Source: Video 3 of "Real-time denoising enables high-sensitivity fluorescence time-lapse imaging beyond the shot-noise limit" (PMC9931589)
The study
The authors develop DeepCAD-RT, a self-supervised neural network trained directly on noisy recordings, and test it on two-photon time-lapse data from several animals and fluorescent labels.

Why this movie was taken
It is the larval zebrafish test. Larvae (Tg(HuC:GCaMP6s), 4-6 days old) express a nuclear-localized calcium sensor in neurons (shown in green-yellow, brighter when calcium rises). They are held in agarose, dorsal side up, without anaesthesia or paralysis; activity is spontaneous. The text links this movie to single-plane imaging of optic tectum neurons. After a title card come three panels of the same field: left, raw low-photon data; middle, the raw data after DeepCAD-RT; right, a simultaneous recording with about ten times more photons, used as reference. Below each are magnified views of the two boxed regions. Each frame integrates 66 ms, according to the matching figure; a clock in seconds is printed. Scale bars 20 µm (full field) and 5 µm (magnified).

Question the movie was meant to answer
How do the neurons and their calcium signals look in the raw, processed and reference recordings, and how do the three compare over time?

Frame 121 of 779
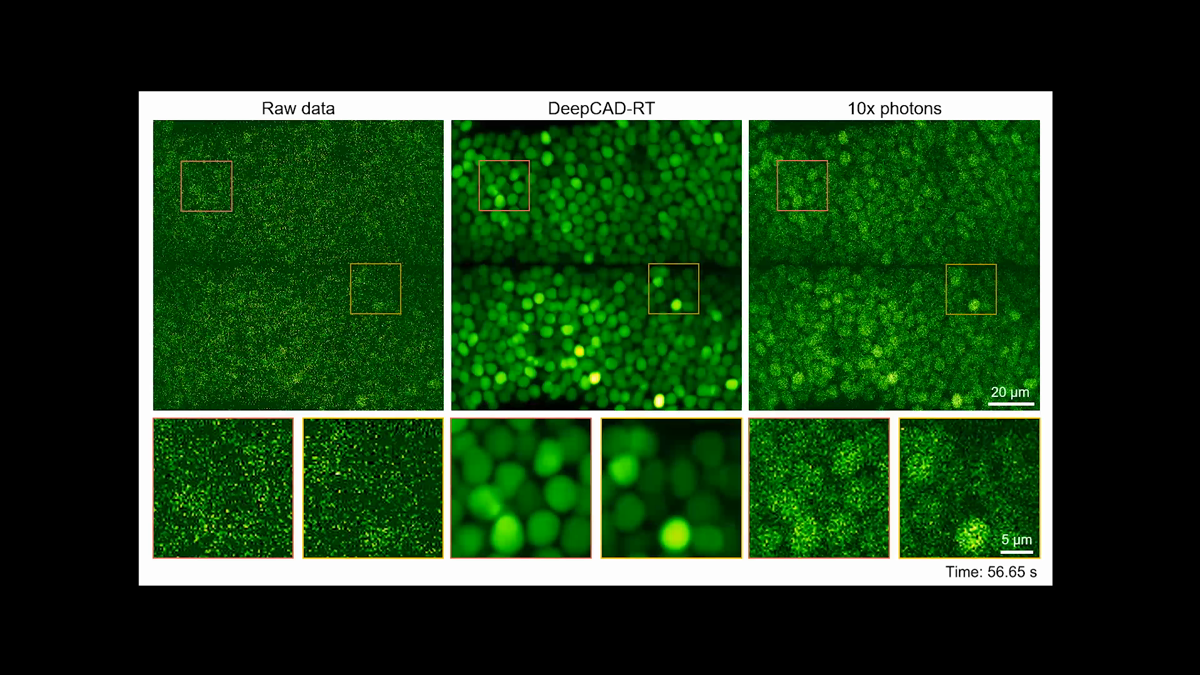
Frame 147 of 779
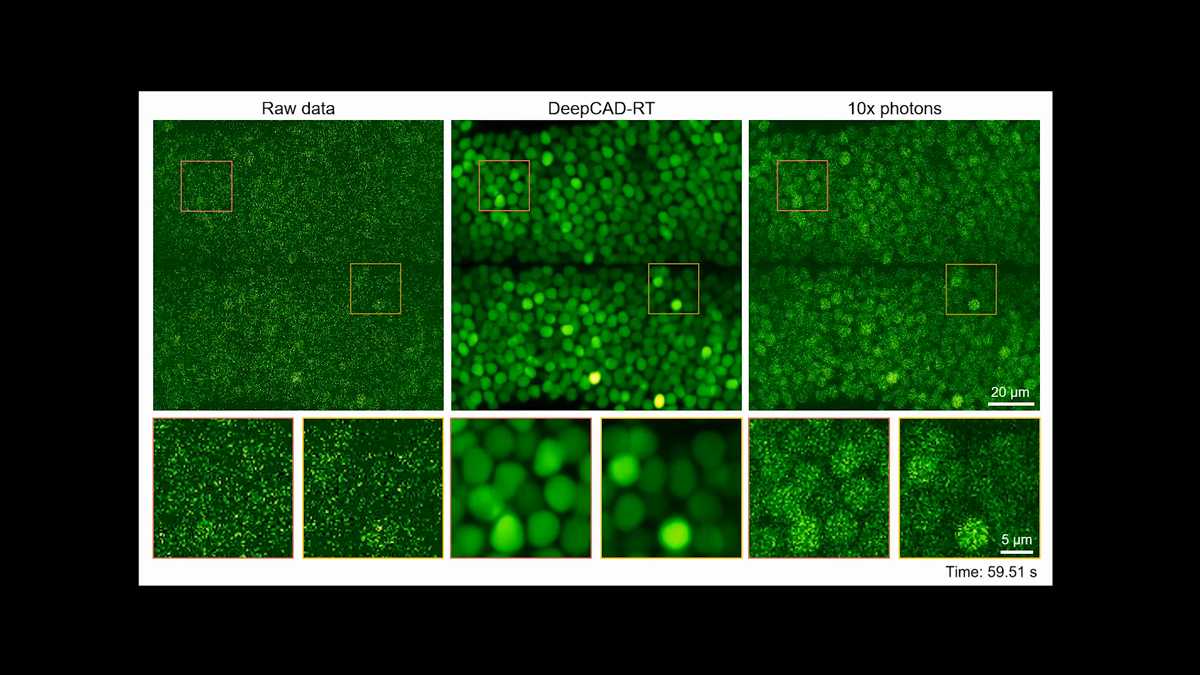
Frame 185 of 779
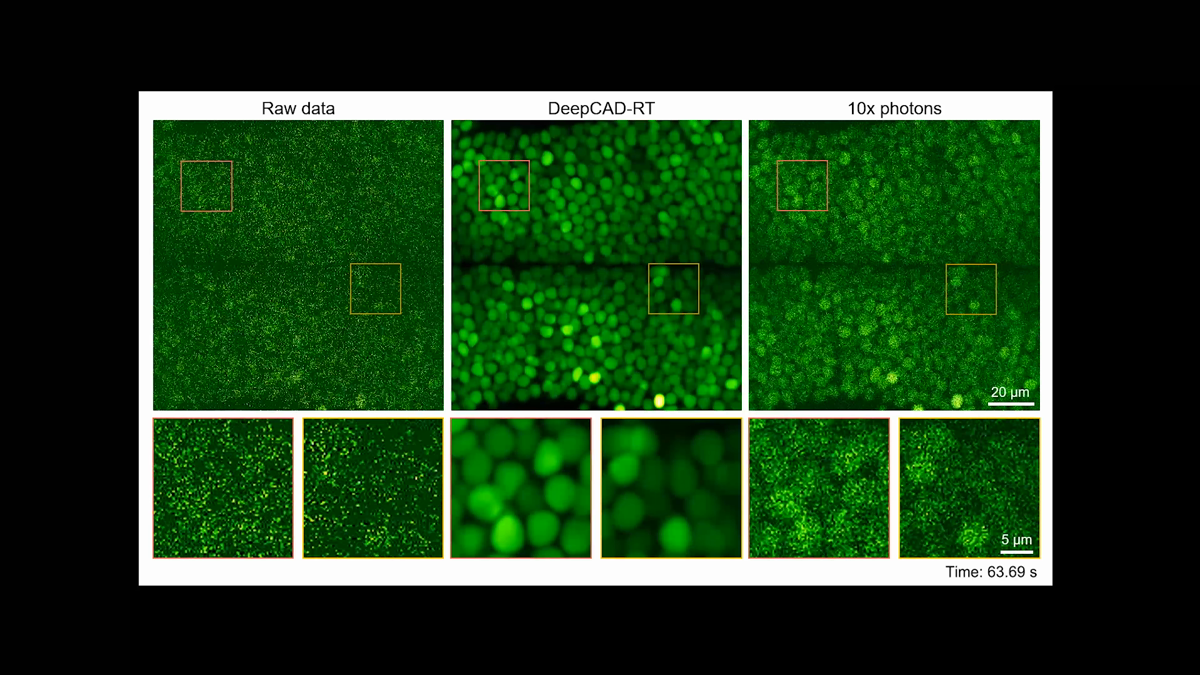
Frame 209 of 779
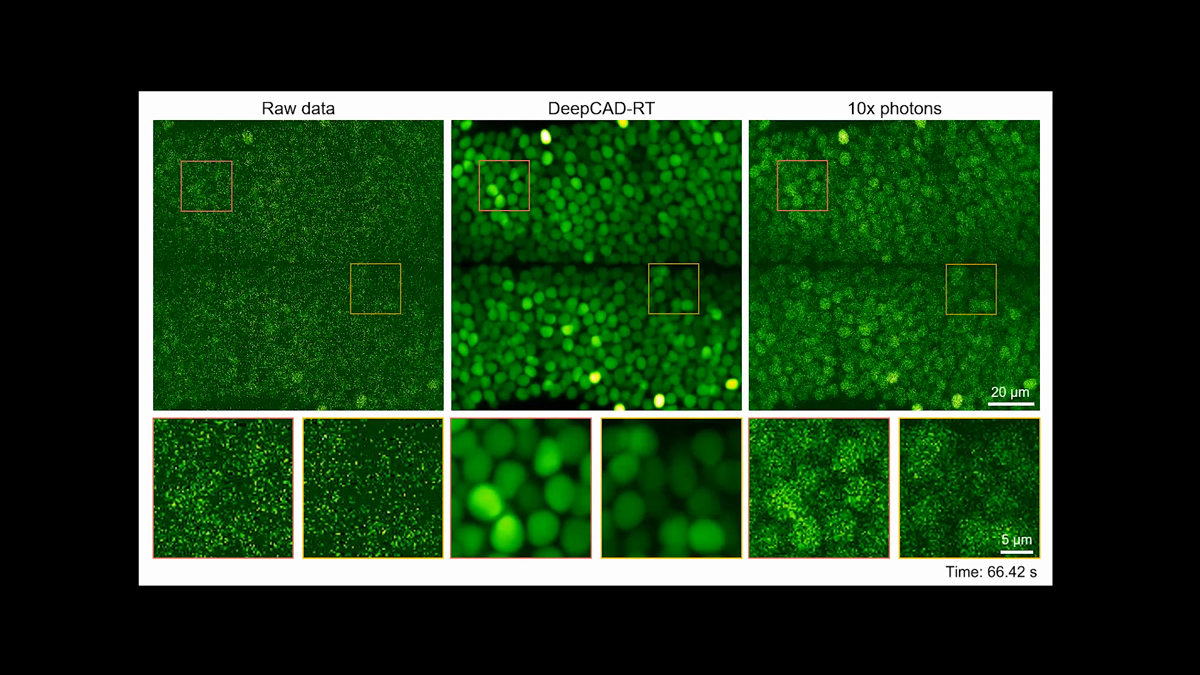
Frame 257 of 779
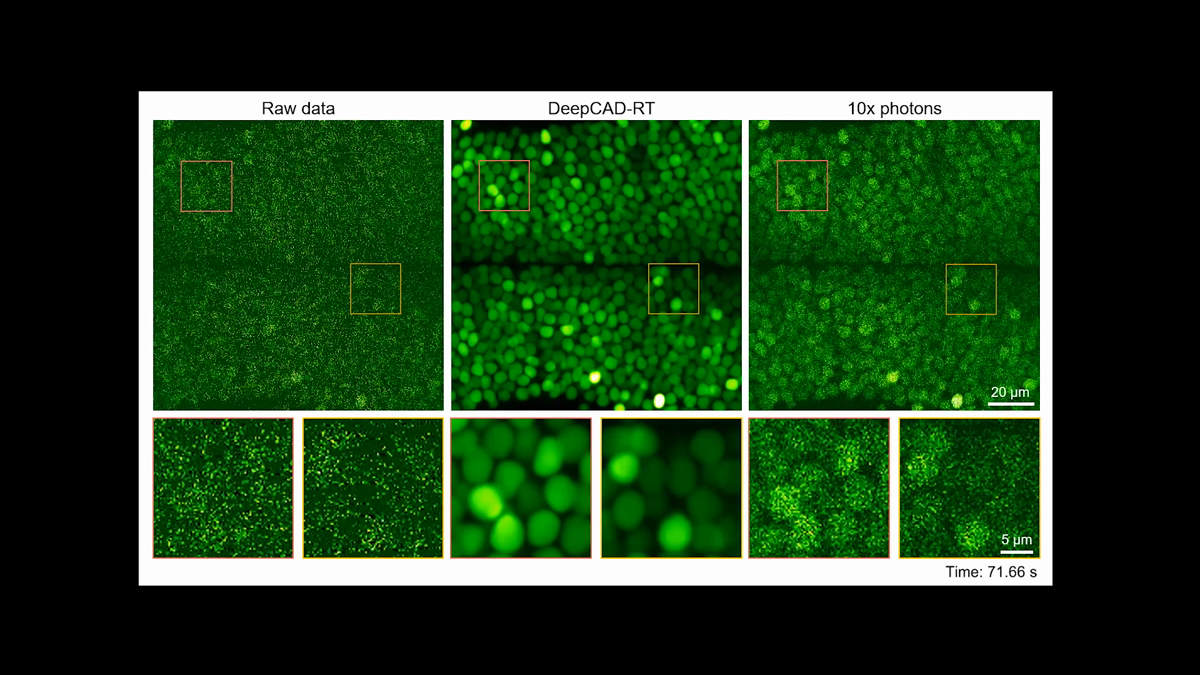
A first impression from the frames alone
A small group of neurons with largely fixed membership, including one distant cell, is active together again and again. Seen: subsets of the same cells brighten together near 55.9, 67, 70, 77.8, 88.5, 103.5 and 117-120 s, and from about 128 s to the end, in both the processed panel and the high-photon reference. Nuclei between the leading cell and the border neuron do not all join, so light spilling from one bright nucleus cannot explain the distant partner. My earlier reference measurements gave pairwise correlations of about 0.4-0.8, which random time shifts did not reproduce. Known: spontaneous topographic assemblies exist in the larval tectum. Inference: the distant member suggests shared input or selective wiring rather than plain proximity.

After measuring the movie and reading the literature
Same scattered fish brain cells repeatedly fire together
In one resting zebrafish larva, eight scattered brain cells on one side of the midline, four of them 34-66 µm from the leading cell, lit up in overlapping subsets in seven bouts within 74 seconds, which fits a kind of spontaneous cell group with outlying 'satellite' members already described in this brain region.

First, what could not be tested. Nobody stimulated the leading cell, no behaviour was recorded, and this is one fish for 74 s. The only other zebrafish movie showed one broad event and no recurring group (0 of 1, a weak test). The cause of the co-activation is therefore untested.

What is seen is solid. In the ten-fold-photon reference, eight discrete nuclei on one side of the midline brighten together: four near the outer border within 16 µm of the brightest cell, and four more at 34, 40, 42 and 66 µm. In seven bouts, 40-41 of 56 possible cell-bouts are filled. All eight join once; the 66 µm cell joins two of seven, the top-edge neuron six. The reader's 70 s event is essentially two cells and 55.9 s is weak.

All 28 pairs stay positively correlated after motion, global brightness and slow trend are removed (mean 0.57, minimum 0.33), and the raw panel gives 0.54. Because I picked members from seed maps, the cleaner evidence is independent of my choice. Clustering recovers seven of the eight in one nine-cell group, where shifted data never exceed four. Eight partners chosen in one half of the film still correlate at 0.50 and 0.48 in the other half, against about 0.2 for random sets. Membership is stable but not sharp: about six of eight partners are chosen both times, and three further cells follow the group strongly.

Spilled light cannot explain the four distant members: the shared signal fades within about 4 µm of each, seven of eight nuclei between lead and edge neuron are unrelated to the lead, and a bright nucleus 10 µm from the lead ignores the group. A local-background correction did weaken the nearest partners. It is over-strict, but their correlations are less secure.

The interpretation is partly supported. Proximity by leakage is out, yet correlation falls with distance, and input, wiring and behavioural drive remain inseparable. Tissue jerks do not track the bouts, though one shift precedes the first. An opposite-edge cell is up in five of seven bouts but is not significantly linked.

In what I read, the source paper uses the recording for image quality only. The biology is in print: tectal assemblies, mostly compact in one hemisphere, some with a few separate 'satellite' cells and gradual, partial recruitment (PMC6850560). Nothing new in kind remains; this is a well-measured instance of it.

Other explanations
1) Motor, arousal or sensory drive as the upstream cause: about 0.35, compatible with an assembly. The larva was not paralysed and no behaviour was recorded. Against: motion jerks correlate only -0.08 to 0.09 with group onsets, displacement -0.13 to -0.22 with group activity. For: a tissue shift at 63.5-64.5 s immediately precedes the first bout (1 of 7).
2) Motion, focus or brightness change: about 0.03. For: the lead's seed map shows striped cell edges, a motion sign, and the edge neuron is cut by the frame. Against: r 0.57 survives regression, edge-lead 0.71, neighbouring nuclei do not join.
3) Spilled light: about 0.02 for the four distant members. It may inflate the neighbour at 9 µm, which nevertheless has its own peak at about 101 s.
4) Denoiser invention: about 0.01; reference and raw panels agree.
5) Chance or selection by eye: below 0.01; held-out and unsupervised tests pass.
6) A bilateral group: about 0.1. The opposite-edge cell (168,287) exceeds z 4 in 5 of 7 bouts, but it is active much of the time, and r with the group is 0.18, shift p 0.077, halves 0.12 and 0.25.

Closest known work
Nearest, opened: PMC6850560 (PLoS Comput Biol 2019), nuclear GCaMP6s, immobilised larvae in darkness, 7 fish, 1 h: 30-50 tectal assemblies per fish, over 90% compact within one hemisphere, some with a few 'satellite' cells separate from the core, ipsilateral or contralateral; partial, gradual recruitment. Same: core, satellites, partial recruitment. Differs: here one assembly, one plane, 74 s, not paralysed, loose core. Left as new: nothing in kind; only this instance, in this recording.
PMC6021757 (opened, passages): compact spontaneous tectal assemblies, some preceding tail movements.
PMC8075578 (opened, passages): recurring spontaneous assemblies from 4 days; correlations fall with distance.
PMC9940913: abstract only. PMC4353685 (Romano 2015): not available.

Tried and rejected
Local-background regression went against the finding: lead-faint r fell from 0.72 to 0.20 and neighbour dropped off the list. I discarded it because the annulus holds the lead's own halo and other members (lead sd fell from 71 to 29), but it means correlations among near members are less secure than those of distant ones. Border cell (16,3): rejected, active once, r -0.29 with the lead after regression. Leading cell: none by lag. Opposite-edge cell: not significant. A check's core test used a wrong cell, (153,5), for the edge neuron (mean 0.45, some pairs about 0); a check repeats it with the right one. Video 4: no recurring group. Brief rises in the denoised trace of nucleus (97,38) at about 101 and 122.5 s, absent from the reference, were not followed.

